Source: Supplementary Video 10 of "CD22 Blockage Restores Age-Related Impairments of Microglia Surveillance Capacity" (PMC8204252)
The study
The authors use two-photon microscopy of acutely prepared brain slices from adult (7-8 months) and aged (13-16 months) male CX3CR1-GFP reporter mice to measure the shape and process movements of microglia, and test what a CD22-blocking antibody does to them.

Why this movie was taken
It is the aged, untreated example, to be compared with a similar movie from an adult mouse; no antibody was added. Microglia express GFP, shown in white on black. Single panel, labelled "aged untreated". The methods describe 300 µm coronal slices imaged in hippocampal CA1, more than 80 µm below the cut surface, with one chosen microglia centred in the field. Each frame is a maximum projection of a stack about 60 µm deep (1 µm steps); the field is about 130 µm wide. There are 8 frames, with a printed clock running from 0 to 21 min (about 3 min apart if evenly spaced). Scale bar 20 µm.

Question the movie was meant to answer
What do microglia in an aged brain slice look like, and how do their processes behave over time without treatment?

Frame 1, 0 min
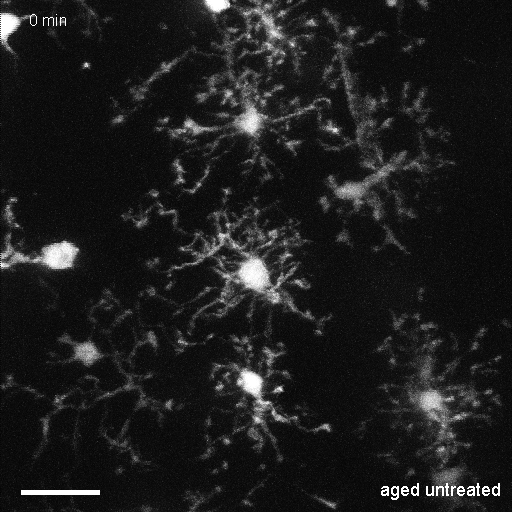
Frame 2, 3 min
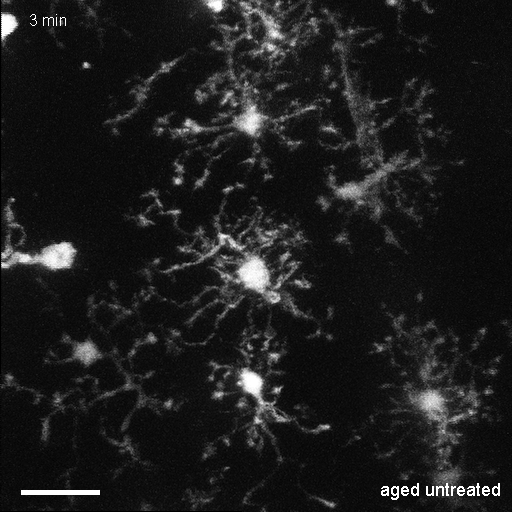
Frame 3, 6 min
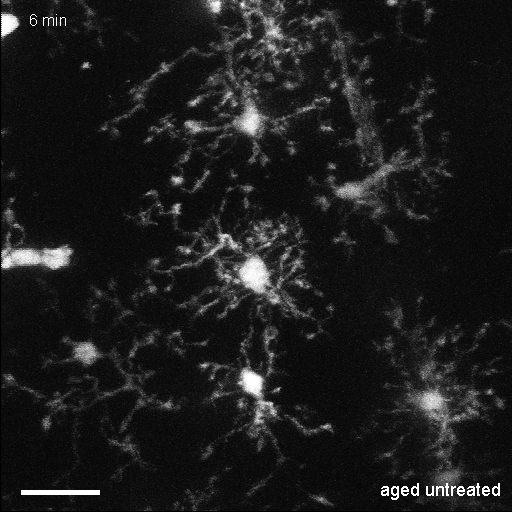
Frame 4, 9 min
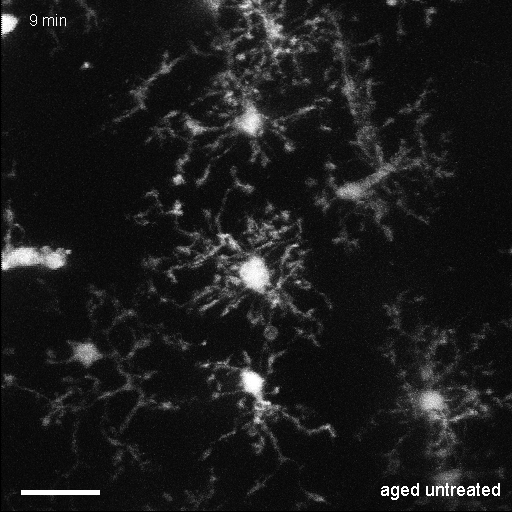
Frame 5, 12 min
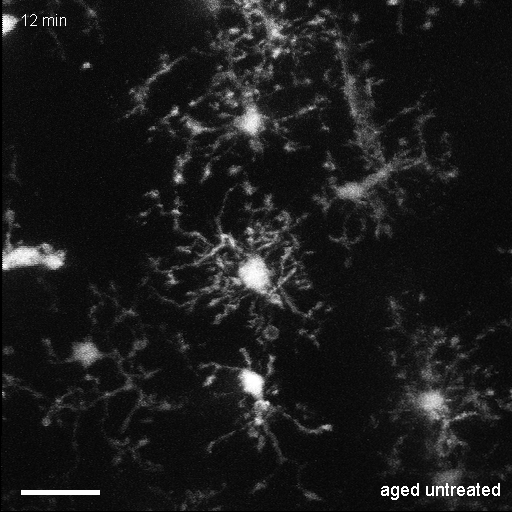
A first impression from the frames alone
A compact GFP cell shifts its bulk through its own stalk and becomes a tapered body in 21 min. Seen: a round bulb on a thin stalk (0-3 min) becomes two masses of similar width at 6 min. The inner mass then dominates (9-15 min), and one tapered body remains at 21 min. The free end retreats about 4-5 µm while ramified somata stay fixed. Established: surveying microglia normally keep the soma still. Inference: the bulk passes inward along a pre-existing process, like soma or nuclear translocation through a narrow passage, or amoeboid squeezing along a vessel. Cell identity is open (mobile microglia, perivascular macrophage or monocyte). A similar stalked round cell in the adult companion stayed still, so the shape may be common and the motion the unusual part. That compares only one cell from each movie.

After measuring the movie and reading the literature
A brain immune cell pours through its stalk
In a slice of aged mouse brain, one bright immune cell at the edge of the view shifts its bulk sideways through a narrow neck into its own stalk within 21 minutes, while the branched cells around it keep their bodies still.

What cannot be tested comes first: there is no nuclear label, no depth information, no cell-type marker, and the cell is cut by the field edge. The claim is about one cell.

Surveying microglia move their branches while the body stays put. In this aged, untreated slice five branched cells shift their bodies by at most 0.4 µm in 21 min. One compact bright cell at the left edge does not. It starts as a round bulb on a stalk. By 6 min the stalk has filled and two lobes are joined by a waist; by 21 min the outer lobe has emptied, leaving a ragged tail on a body that reaches the edge. The share of signal outside the waist falls from 70 to 42 to 11 % (frames 1, 3, 8), and in the first 6 min the outer loss (61.6k units) matches the inner gain (61.1k). The waist and the receiving lobe stay in place while the outer lobe recedes. With one identical measure, none of 36 other bright objects in four deep-slice movies changes by more than 0.19, against 0.44 here. So the observation is real.

The pattern fits a cell body passing into its own process and drawing in its rear. That the nucleus moves, or that the neck is a true constriction, is inference. Against the reading: projections do not conserve volume; two other bright edge cells fade to 17 and 26 % and some windows lose 18-28 %, so loss in depth or two overlapping cells cannot be fully excluded. Whether it is a microglia, perivascular macrophage or monocyte is open.

It does not repeat: 0 of 3 comparable movies. The adult stalked cell stays still; an aged IgG edge cell shifts only 1.8 µm; the aged CD22 movie has nothing comparable. No age effect can be claimed.

The paper analyses the centred cell and reports process measures. Its Figure 3A shows this field late in the movie, the cell an unremarked bar; Supplementary Figs 1 and 4 do not address it.

The behaviour is of a known kind: mobile somata in aged CX3CR1-EGFP slices (PMC13365027), somata moving along pre-extended processes in prion-infected slices (PMC12782555), and cell bodies set in motion by slice cutting (PMC11208608), a plain cause unrelated to age. What is left as new is a detail, the emptying past a stationary 2-3 µm waist, seen once. Unprojected stacks with a nuclear dye would settle it.

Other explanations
1. Two overlapping cells, one entering as the other leaves in depth: about 10 %. For: two lobes, projection, edge position. Against: loss and gain agree within 1 % over frames 1-3 and a bridge joins the lobes throughout. Not excluded without the stack.
2. Focus drift or a tilted cell sliding out of the stack: about 7 %. For: two other bright edge cells fade and some wider windows lose 18-28 %. Against: five somata keep 91-97 % of core signal and fixed centres; no other object shows a comparable sideways swap.
3. Cytoplasm flows while the nucleus stays: about 8 %. Against: only 11 % of signal remains right of the neck by frame 8, so a nucleus in the starting bulb should have left it; a nucleus off-field all along is possible.
4. Perivascular macrophage or monocyte instead of microglia: about 35 % as to identity, with the same motion; untestable here.
5. Slice injury rather than ageing as the trigger: cannot be separated; known to move microglial bodies (PMC11208608).

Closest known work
Nearest: PMC13365027 (opened, partly read). CX3CR1-EGFP acute cortical slices, young versus aged (about 605 days); a subset of aged microglia has pronounced soma mobility; cites Hefendehl 2014 for the same in vivo. Same: reporter, acute slice, ageing, mobile soma. Differs: cortex, older mice, 20 µm sections as printed, widefield 10x tracking, mostly ramified cells.
PMC12782555 (opened, passages): prion-infected slices; 'cell somas translocated along some of these processes while others retracted'. Same: mode of movement. Differs: disease, cortex.
PMC11208608 (opened, passages): slice cutting drives microglial cell bodies toward cut surfaces in 300 µm CX3CR1-GFP slices. Same: preparation. Differs: mostly young mice, movement along depth.
PMC11604457 and PMC4634193: abstract openings only.
Left as new: only the detail that the body empties past a stationary 2-3 µm waist within minutes, seen in one CA1 cell; not found in the passages read, after eight title-and-abstract searches, which is a weak test.

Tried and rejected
Soma boxes and the cell window of a check were misplaced and are discarded in favour of checks. Blob tracking agrees for this cell (24 px, 6.1 µm) but jumps between fragments in dense fields, and its output was cut before Video 1; not used as a count. The side-share control replaces it. Drift, saturation, repeated frames and bleaching were checked; none produces the sideways swap, but fading contributes to the late signal loss. No frequency or age comparison is attempted.

